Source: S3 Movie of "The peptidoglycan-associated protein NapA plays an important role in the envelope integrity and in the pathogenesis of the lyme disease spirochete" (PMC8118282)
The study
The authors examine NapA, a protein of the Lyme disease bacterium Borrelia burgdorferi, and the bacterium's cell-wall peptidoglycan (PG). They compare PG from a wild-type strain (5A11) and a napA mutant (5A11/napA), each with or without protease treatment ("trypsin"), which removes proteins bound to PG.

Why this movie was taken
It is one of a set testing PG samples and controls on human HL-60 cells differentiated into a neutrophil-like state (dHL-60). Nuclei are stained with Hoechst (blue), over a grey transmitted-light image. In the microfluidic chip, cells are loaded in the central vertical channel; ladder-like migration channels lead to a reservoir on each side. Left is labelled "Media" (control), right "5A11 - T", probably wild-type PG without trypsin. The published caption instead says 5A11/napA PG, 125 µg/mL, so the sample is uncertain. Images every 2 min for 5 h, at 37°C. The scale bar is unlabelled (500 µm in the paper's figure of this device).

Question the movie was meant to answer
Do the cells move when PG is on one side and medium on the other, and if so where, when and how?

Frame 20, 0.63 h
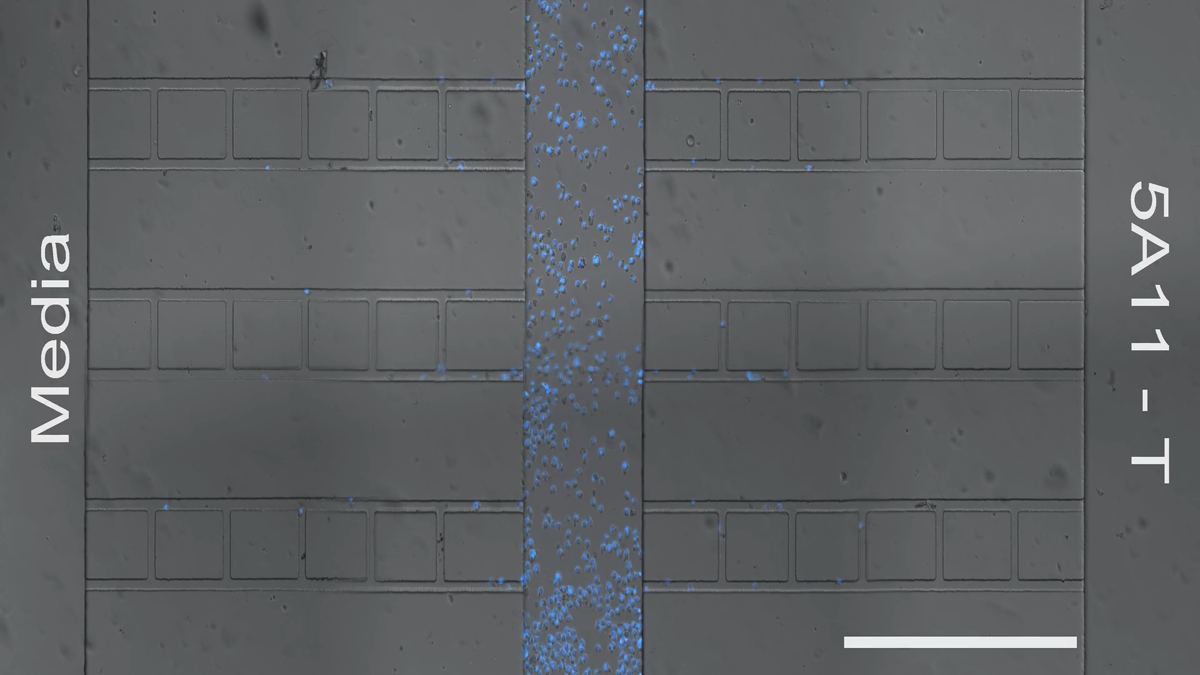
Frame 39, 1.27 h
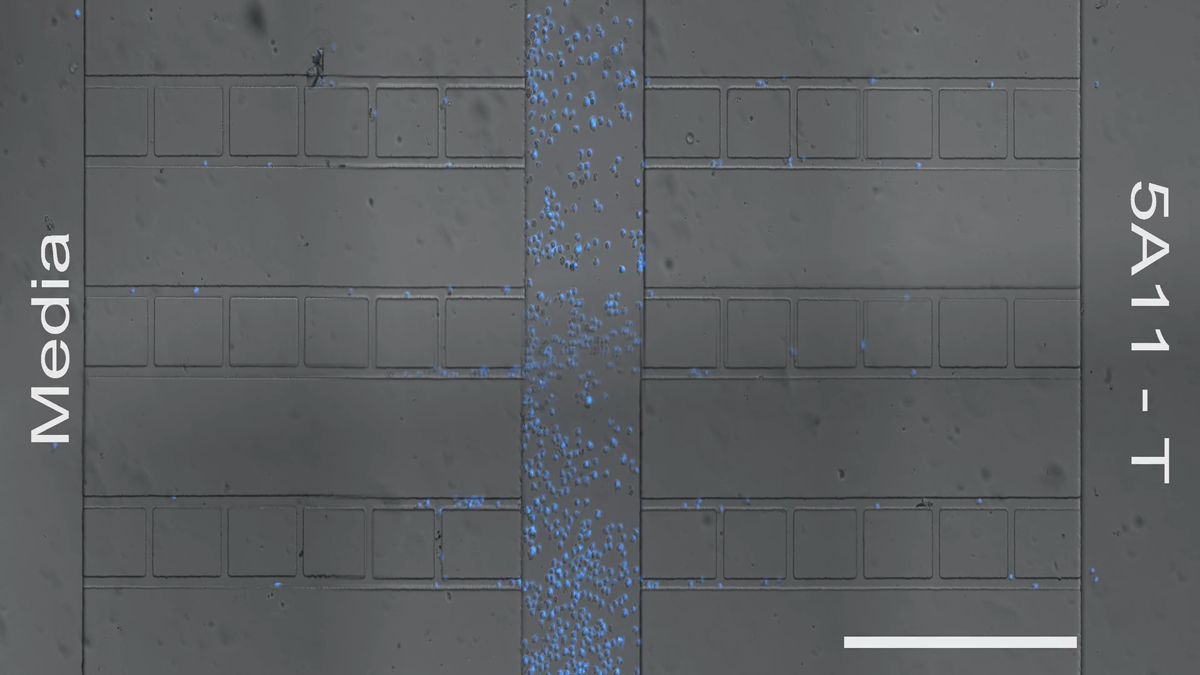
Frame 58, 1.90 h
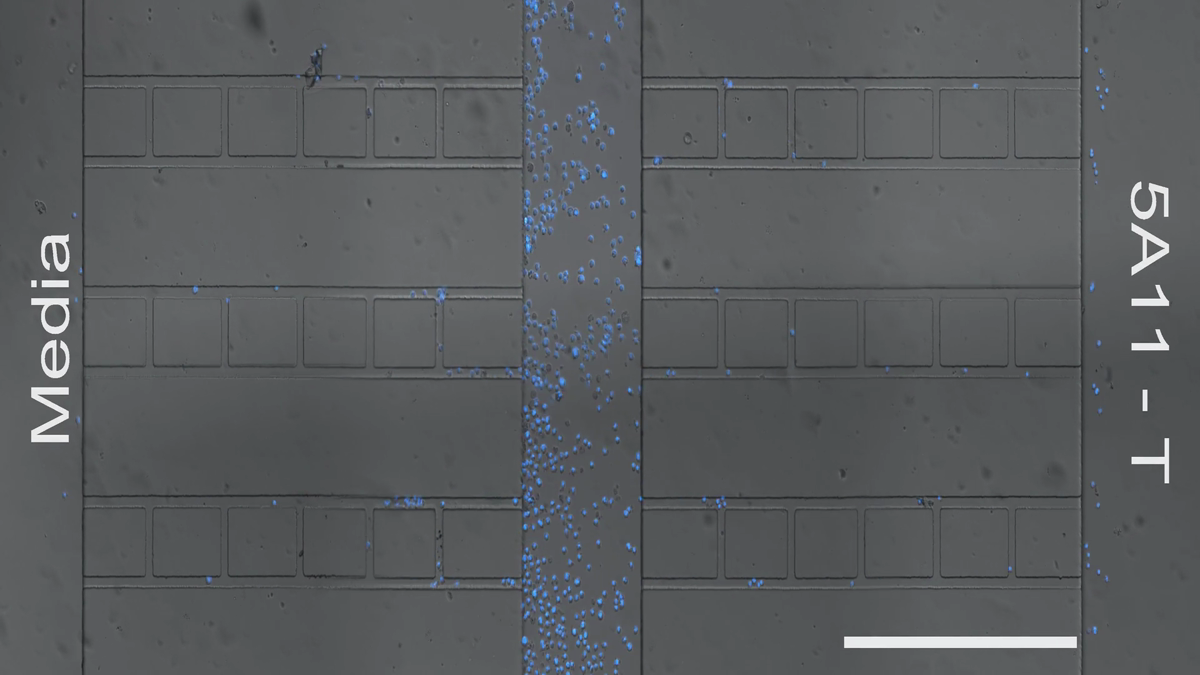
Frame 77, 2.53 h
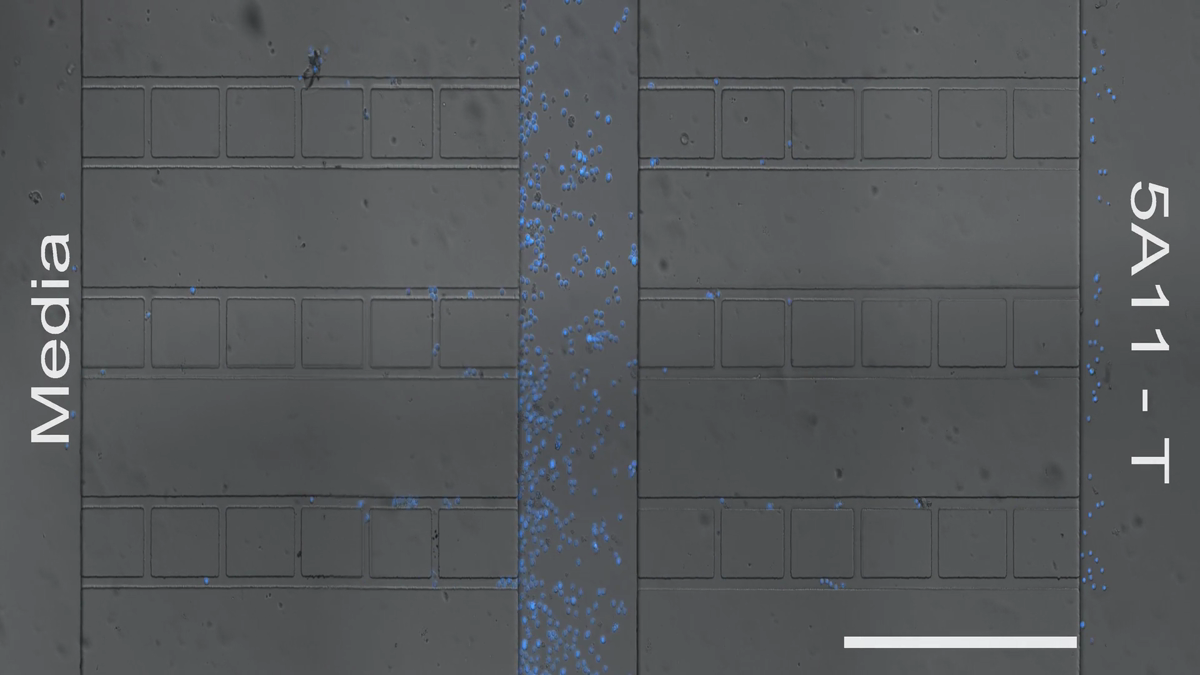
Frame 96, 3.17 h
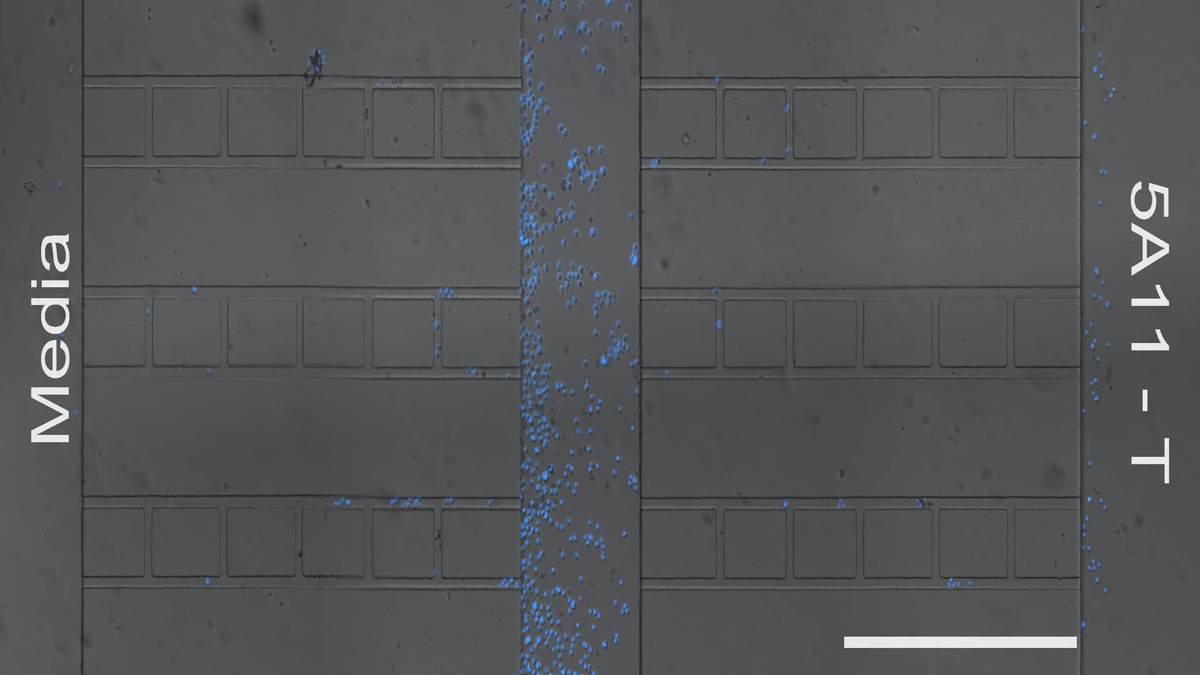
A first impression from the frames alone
Separate cell groups slide toward PG together and stop together. Groups in two parallel channels move and halt in the same few minutes, while cells in another ladder cover nearly 300 µm in one interval (about 140 µm/min if the scale holds). Separate crawling cells have no obvious way to share start and stop times at this speed. A brief pressure pulse across the chip is the likeliest cause, and it would inflate the apparent attraction.

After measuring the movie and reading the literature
Loose cells probably swept toward bait by flow
In one film of white-blood-cell-like cells beside bacterial cell-wall bait, at least 16 cells cross the bait-side channels several times faster than crawling, all in the same direction and spread over more than two hours, which looks more like loose cells drifting in a slow leak of liquid than crawling or a single brief pressure pulse.

What cannot be tested comes first: there are no tracer beads, pressure records or replicates of this condition, so flow is inferred and its cause unknown.

The claimed movement is real. In the lowest bait-side ladder two clumps of nuclei, in parallel channels, slide right by up to 30-38 px per 2-min frame around frames 62-65 and halt at 65-66, although the upper clump was already creeping. In the middle ladder a pair covers 134-138 px per frame, about 145 µm/min if the bar is 500 µm.

The suggested brief pulse is only half right. Fast travel is not confined to those minutes: 16 distinct cells in five of six bait-side channels move above 45 px per frame between frames 46 and 126, and all 16 go toward the bait. Speeds reach 112-132 px by frame 53, peak near 140 at 63-64 and fall to about 45-55 by 118-125. On the media side no cell does this. One adherent cell crawls the other way through the event, and one passage at frames 106-113 is plain by eye.

A lasting leak of liquid toward the bait reservoir, carrying loose cells past attached ones, fits best. Several measurements complicate it. Lower-ladder cells were half as fast as middle-ladder cells at the same time, and one cell at frame 91 lies above the trend. A single cell beside the upper clump stepped 20 px in the same interval, so a ripple on the flow is possible. The slow-cell check cannot see steps above 22 px. Cells in the centre gather at the wrong wall. Two clumps are too few to exclude coincidence; fast cells still pass at frames 69-72, but none tests frames 66-68.

None of five other movies has such a track; the fastest is 40 px per frame. Detection was good on eight sides, poor on the crowded S1 and S4 bait sides. Tracks of 28-40 px in those movies were also all outward, so direction alone proves nothing.

The passages read do not mention flow. The velocity plot ends just under 20 µm/min, while percent migration counts any cell reaching a reservoir. From frame 46, 22 of 29 crossings at x = 950 were fast, but these are unchecked single-step links. Apparent attraction in this movie may therefore be inflated; nothing here shows that the three-replicate result is wrong.

Detached dHL-60 cells floating beside crawling ones are known (PMC9054779), and pressure imbalance in ladder devices is recognised (PMC7231302). This is an ordinary artefact, useful as a caution. Decisive tests: tracer beads, swapped sides, and recounting arrivals with a speed cut.

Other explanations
1) Brief pressure pulse at f62-66 as main cause (first reader): about 10%; a ripple on top of lasting flow is not excluded. For: both clumps and one neighbouring single moved in the same intervals, and the highest speeds are near f63-64. Against: 128-135 px steps already at f53-54, 120 at f59, 86-98 at f69-72, transits to f126 and later. 
2) Fast chemotaxis or collective signalling: about 7%. For: toward PG, absent on media side, and outward-only persistent runs occur elsewhere. Against: 50-155 µm/min versus about 10-25 px/interval crawling here and at most 40 px toward fMLP (low detector power on that side); falling speeds; paper's values end near 20 µm/min. 
3) Stage jump or splice: below 1%; walls, debris and stuck cells (723, 918 px) hold still to a few px. 
4) Mislinking: below 3% for the 16 tracks (shuffle 0.1; one transit seen directly), but larger for the single-step counts of a check.

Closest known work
Nearest: PMC9054779 (opened, selected passages): detached dHL-60 cells float at 35.5 µm/min in flow made by a temperature gradient, and at about double under higher imposed flow, while adherent cells crawl. Same: carried and crawling populations of the same cells. Differs: known flow, open chamber, no bait ladder. PMC7231302 (opened, selected passages): ladder-type gradient designs can suffer pressure imbalance across the chamber. Same: suspected failure. Differs: Jurkat cells, no measured false attraction. PMC8289190 (abstract only): flow-free gradient device. The device paper (source ref 55) was not found or read. Left as new: only that this particular published movie seems to show it; not a new phenomenon.

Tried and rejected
Brief pulse: no shared jump of slow cells at f62-66, with the 22 px limit noted. Stage drift or splice: wall registration. Chance linking: frame shuffle. Poor detection in controls: injected tracks, which exposed low power on S1 and S4 bait sides; the main movie's own sides recovered 91/150 and 108/150. The first batch registration printed nothing and was redone. Literature searches found no direct report in neutrophil ladder chips.

